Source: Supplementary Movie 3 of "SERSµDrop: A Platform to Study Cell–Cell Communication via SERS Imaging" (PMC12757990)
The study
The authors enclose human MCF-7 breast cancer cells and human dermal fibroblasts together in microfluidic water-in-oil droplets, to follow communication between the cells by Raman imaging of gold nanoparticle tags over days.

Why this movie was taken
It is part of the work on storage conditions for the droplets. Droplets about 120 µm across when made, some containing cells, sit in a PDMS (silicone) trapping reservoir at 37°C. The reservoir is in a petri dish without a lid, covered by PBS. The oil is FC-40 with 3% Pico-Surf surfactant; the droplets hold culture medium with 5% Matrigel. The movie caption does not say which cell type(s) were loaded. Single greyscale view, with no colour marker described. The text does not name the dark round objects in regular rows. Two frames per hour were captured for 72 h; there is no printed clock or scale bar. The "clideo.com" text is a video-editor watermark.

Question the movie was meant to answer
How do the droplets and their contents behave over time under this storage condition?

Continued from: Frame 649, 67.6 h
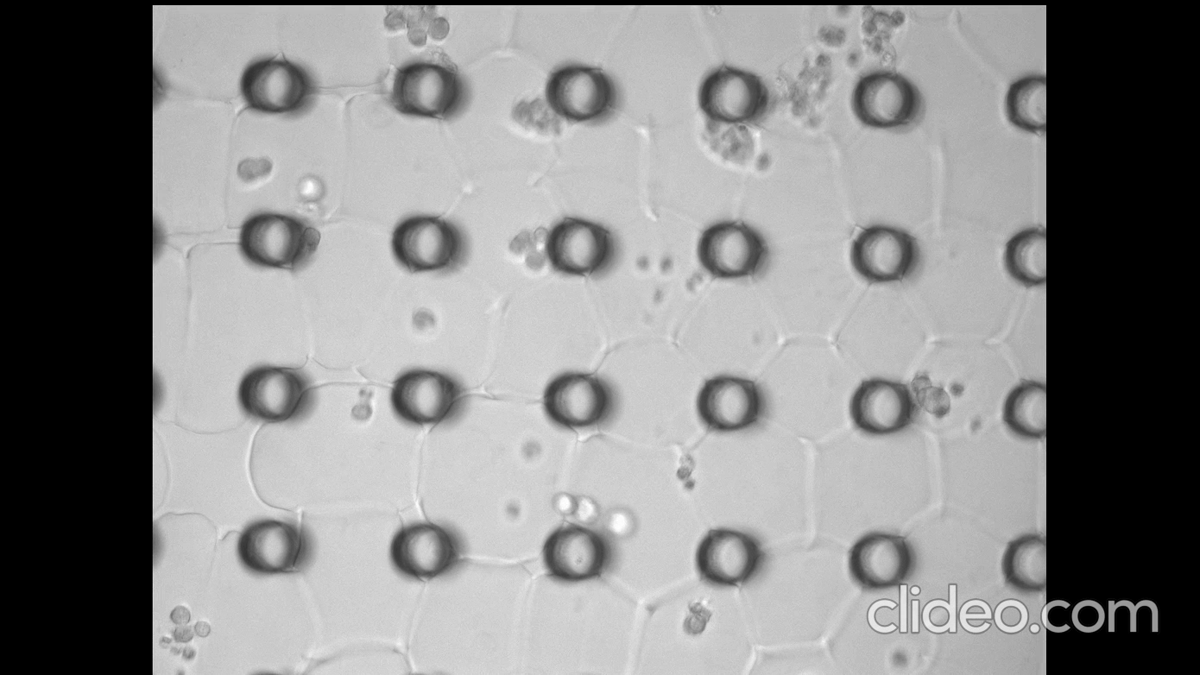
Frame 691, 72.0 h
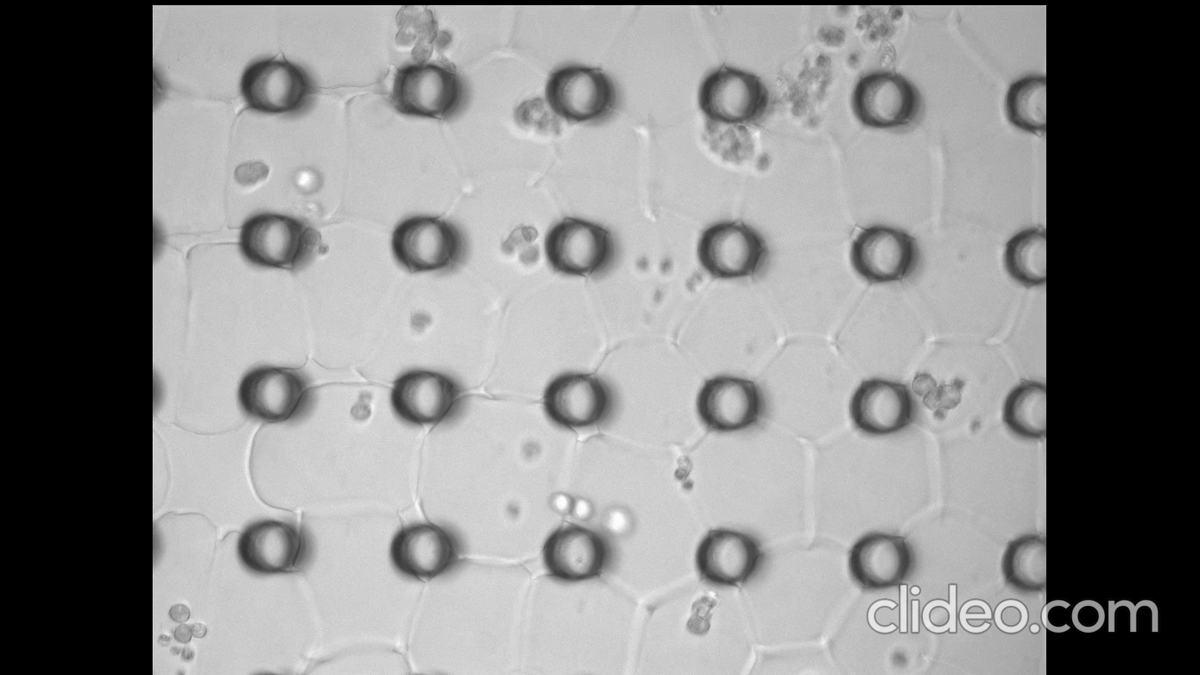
The cell groups keep rearranging to the end of storage while the compartment borders hold still, so packing is stable even though a few borders still end freely. Beside the third full post of the second row, the pale sphere's group shifts off the post. By 72 h the sphere has become a sharp ring lying over the upper cell, having sat at the clump's edge. This favours a separate body, such as a swollen cell, detached bleb or oil droplet, over a vacuole fixed inside one cell.

At the upper-left post, a small dark body emerges from the dark companion by about 71 h. A similar body sat at that edge from about 57 to 64 h, so it has probably swung back into view rather than newly blebbed.

The right-edge aggregate opens into a rounded cell and a lobed mass, and the top-edge cluster returns to its post from about 71 h. Weak contacts, tipping or cell activity could explain both. The bright cells stay bright. I see no clear division, and movement alone does not prove viability.

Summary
Each surfactant-coated droplet is a small culture: cells share the enclosed medium, while oil and PDMS should let gases through. For about 20 h, droplets kept their size and contents, and rounded cells formed small groups that turned, opened and closed without clearly spreading or dividing. At 20.0 and 28.8 h, sudden inflows, probably of oil or from tilt, packed the trap. Residents moved with their cells, and newcomers brought large multicellular masses. Droplets pressed into polygons without visible fusion, and by 34.2 h they had tightened into a foam.

Oil pockets between droplets then closed and the walls faded, from 35.8 h; by 42 h none was visible. Several groups in the upper rows crossed former boundaries, while the lone cell and separated pair stayed almost in place. Borders returned from about 44.6 h in the same places but bright instead of dark, formed a network by 52.8 h and then stabilised, some with free ends. Cells kept rearranging to 72 h, large masses loosened, some cells turned lastingly bright and one group acquired a pale sphere.

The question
The movie answers the question partly. It shows clearly that separate, round droplets do not last 72 h here: they are intact at 0.0 and 19.0 h, displaced and packed at 31.5 h, without visible walls at 43.6 h, and a polygonal network at 72.0 h. The authors' caption attributes the outcome to oil loss and describes shrinkage. The closing oil pockets fit oil loss, but measured resident outlines stay within about 5% to 28.4 h, so shrinkage of the droplets themselves is not shown by then. Some cultures probably mixed, because cells crossed old boundaries, yet the returning network matches the earlier one closely, suggesting that most compartments kept their outlines or left traces. Even intact films need not isolate small molecules: in another fluorinated emulsion, surfactant assemblies carried them between droplets (PMC4735829). Without another storage condition the open dish cannot be blamed. Cells remain visible and mobile, but viability, cell type and growth are undetermined. Newcomers also prevent tracking by trap position.

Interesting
Small groups turn and reopen even when droplets barely move (31.5–32.6 h), and cohesion differs between groups. The movement is certain; active cell forces are only a guess, since internal flow could turn them. Faster imaging with tracer beads, dead-cell controls and actomyosin or cadherin inhibition would separate these causes.

A small lobed aggregate crosses a border, spans two posts as a strand from about 40 to 44.6 h, then releases by 45.6 h and shortens into a clump at one post. Cells may have reached PDMS after losing their droplet wall, attached and pulled; fibroblasts could do this. I have low to moderate confidence, because stretched Matrigel or debris fits too. Actin, collagen and fibroblast labels, plus contractility inhibition, would test it.

Three neighbouring cells turn bright together at 45.2 h and stay so; the two-lobed group did the same by 38.1 h as it crossed a border. The large mass also brightened during its crossing but soon darkened again, which favours altered refraction or position over injury in its case. The lasting cases stay open. Dyed oil, focal stacks and a live/dead stain would distinguish them.

